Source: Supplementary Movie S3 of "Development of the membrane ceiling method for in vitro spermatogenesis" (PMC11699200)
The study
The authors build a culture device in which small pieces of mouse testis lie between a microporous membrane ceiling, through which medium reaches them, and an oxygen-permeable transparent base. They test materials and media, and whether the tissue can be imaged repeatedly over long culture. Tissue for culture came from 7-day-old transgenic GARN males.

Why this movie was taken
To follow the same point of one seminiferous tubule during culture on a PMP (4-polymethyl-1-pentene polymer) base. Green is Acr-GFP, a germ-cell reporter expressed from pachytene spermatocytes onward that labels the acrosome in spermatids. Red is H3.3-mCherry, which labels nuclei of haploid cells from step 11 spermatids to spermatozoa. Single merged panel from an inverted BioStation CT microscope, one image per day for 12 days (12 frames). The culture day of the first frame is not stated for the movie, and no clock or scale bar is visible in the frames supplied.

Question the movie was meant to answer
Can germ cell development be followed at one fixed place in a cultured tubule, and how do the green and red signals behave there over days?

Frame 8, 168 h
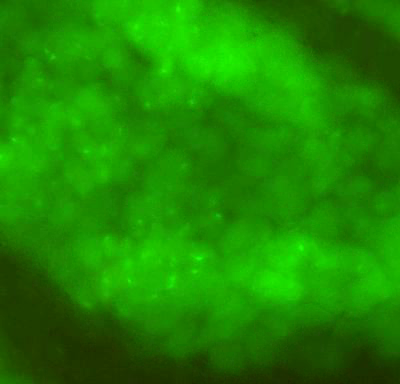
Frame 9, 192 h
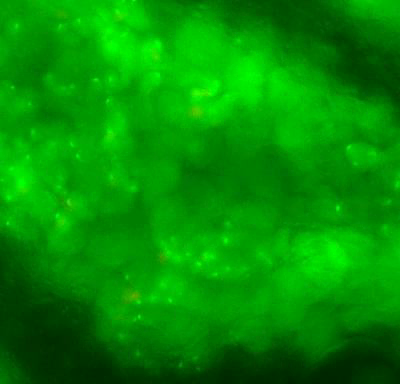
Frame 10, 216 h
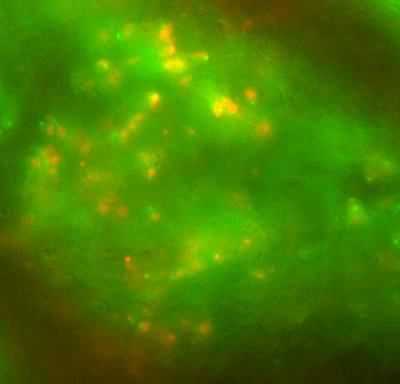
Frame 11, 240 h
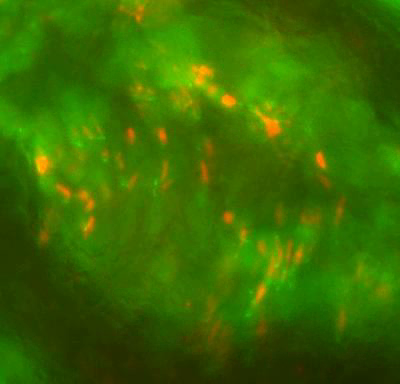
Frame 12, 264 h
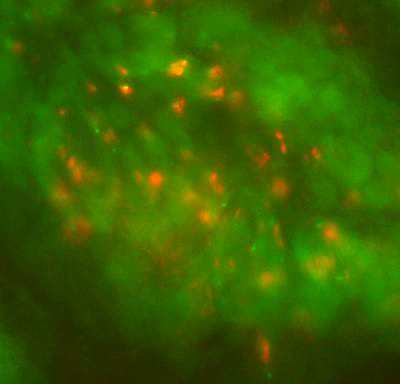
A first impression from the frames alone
Elongated spermatid heads lie side by side as a bundle in cultured tissue. At 240 h a group of slender H3.3-mCherry bodies lies nearly parallel, pointing between wall and core, with fine Acr-GFP specks among them and at some wall-facing ends. In normal testis, Sertoli cells hold step 11 and later heads in recesses with the acrosome toward the wall. The inference is that Sertoli cells in this device can still orient and anchor a cohort of spermatids, which is more than germ-cell differentiation alone. One blurred widefield plane cannot show the anchoring junctions.

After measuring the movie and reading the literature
Sperm heads lie parallel in cultured mouse tubule
In 1 of 12 daily frames, eight maturing sperm heads in cultured mouse testis lie nearly parallel, but 26 of the 32 measurable heads in that frame lie within 30 degrees of one shared axis whatever the direction of the nearest tubule wall, so the picture does not show that support cells anchored the group toward the wall.

During the last steps of sperm formation, Sertoli cells normally hold spermatid heads with the acrosome toward the tubule wall. The first reader saw a parallel group of heads in a cultured tubule and inferred that Sertoli cells in this device can still orient and anchor a cohort.

The tests that would show anchoring, head angles in three dimensions and an actin or espin stain, cannot be run on these files. The two substitutes that could be run did not support it. The group points about 20 degrees from the local wall normal, but giving those positions the angles of other heads in the frame yields the same 20 degrees (p = 0.49). Acrosome signal was brighter at the wall-facing end in only 3 of 8 heads, with specks at both ends.

What is seen is narrower. In 1 of 12 frames, 240 h, eight slender mCherry bodies lie within about 30 degrees of each other (order 0.96), five or six of them tightly packed. The box was chosen by eye, and a body just outside lies crosswise. The same box holds one elongated body the day before and one the day after. The other 24 heads share nearly the same axis (order 0.62), so that 26 of 32 lie within 30 degrees of it. Thirteen heads near the left wall sit about 50 degrees from its normal. Across all 32 there is a weak radial trend (p 0.044-0.065) that shuffling removes.

Smear in the red exposure is not fully excluded. Smearing neighbouring frames by 9 pixels reproduces the order (0.67-0.76) but not the elongation (aspect ratio 1.4-1.6 against 2.2). Smearing by 17 pixels reproduces the elongation but leaves no off-axis heads, against 6 of 32 here. Bodies in this frame are also taller than in its neighbours, which fits some smear; the 25 degree difference between upper and lower heads does not.

The best account is ordinary: spermatids probably held by Sertoli cells, seen obliquely, about 55%. Supplementary Fig. S3A of the paper shows grouped heads with caps mostly on one side (by eye), better evidence for normal polarity than this movie. Movie S4 agrees, but a colour offset along depth would mimic it. I found no discussion of orientation in the text read.

Aligned heads are known in adult rat; culture papers opened gave no head angles in the passages read. What is left is one measured frame. A planar alignment in culture gets 8%; mechanical alignment is likelier.

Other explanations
1. Directional smear in the red exposure. For: axis near image vertical; a 9 px synthetic smear gives R 0.76 (frame 10) and 0.67 (frame 12), close to frame 11's 0.70; frame 11 bodies are taller (25th percentile height 13 px, against 9-10 in frames 10 and 12); a 9 px horizontal smear of frame 11 lowers its R to 0.25. Against: at 9 px the median aspect ratio is only 1.43-1.56, against 2.22; reaching 2.2-2.4 needs about 17 px, which gives R 0.94-0.96 and 0 heads over 30 deg off-axis, against 6 of 32; some red bodies are only 8-10 px tall; GFP specks are isotropic (R 0.12; this tests the green exposure only); upper and lower axes differ by 25 deg. Sole cause about 10%; contributing about 25%.
2. Alignment by flattening, flow or shear in the thin chamber, or heads lying free in the lumen. For: axis independent of wall; group absent the day before and after. Against: no direct test; nothing measured excludes it. About 20%.
3. Planar alignment of heads across the epithelium as in adult rat. For: shared axis with slow spatial change. Against: 1 frame, 1 tubule, no depth, no persistence shown, neighbour test negative. About 10%.
4. Chance grouping or projection. For: one group, one frame, box chosen by eye. Against: R 0.96, random-subset p 0.005. About 5%.

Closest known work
Nearest: PMC11699200 (source, opened) pictures grouped capped heads in the same device without discussing angle. Left as new here: only the measurement of a shared axis in 32 heads of 1 frame.
PMC5832773 (opened, passages): adult rat in vivo, heads perpendicular to the basement membrane and uniformly aligned across the epithelium; same kind of order, differs in species, in vivo setting and molecular tests.
PMC10079070 (opened, passages): same two reporters, double-positive elongating spermatids in cultured tubules; no head angles in passages returned.
PMC6780044 (opened, passages): flat cultured mouse testis with many elongating spermatids and 'authentic histological figure'; no angles returned.
PMC4467084, PMC5648490, PMC4759809 (opened, passages): explant or microfluidic spermatogenesis; no head orientation returned.
PMC13227114 (opened, word search): Sertoli maturation in culture; no match for ectoplasmic, espin, orient, polarity or elongat.
PMC6391420 (abstract only): planar alignment in rat, Dvl3.
Figures of these other papers could not be viewed, so they may show oriented heads.

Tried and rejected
Nearest-wall angle: group looks radial, but the shared axis explains it equally well. GFP at wall end: 3 of 8, no polarity. Smear control: large smear alone does not fit; a 9 px smear reproduces the order but not the elongation, so a partial smear stays open. Neighbour alignment beyond the shared axis: none. Tracking heads between days: green correlates 0.46-0.58 and red 0.22-0.24 at best shift, so not possible. A first registration attempt failed on a software argument at the end of a check and was redone. S4 polarity: not separable from an axial colour offset. Not run: 3D angles, junction stains, measurement of Fig. S3A, age-matched testis. Limits: 8-bit compressed RGB with visible blocks, no scale bar, one plane, walls from a blurred GFP contour.

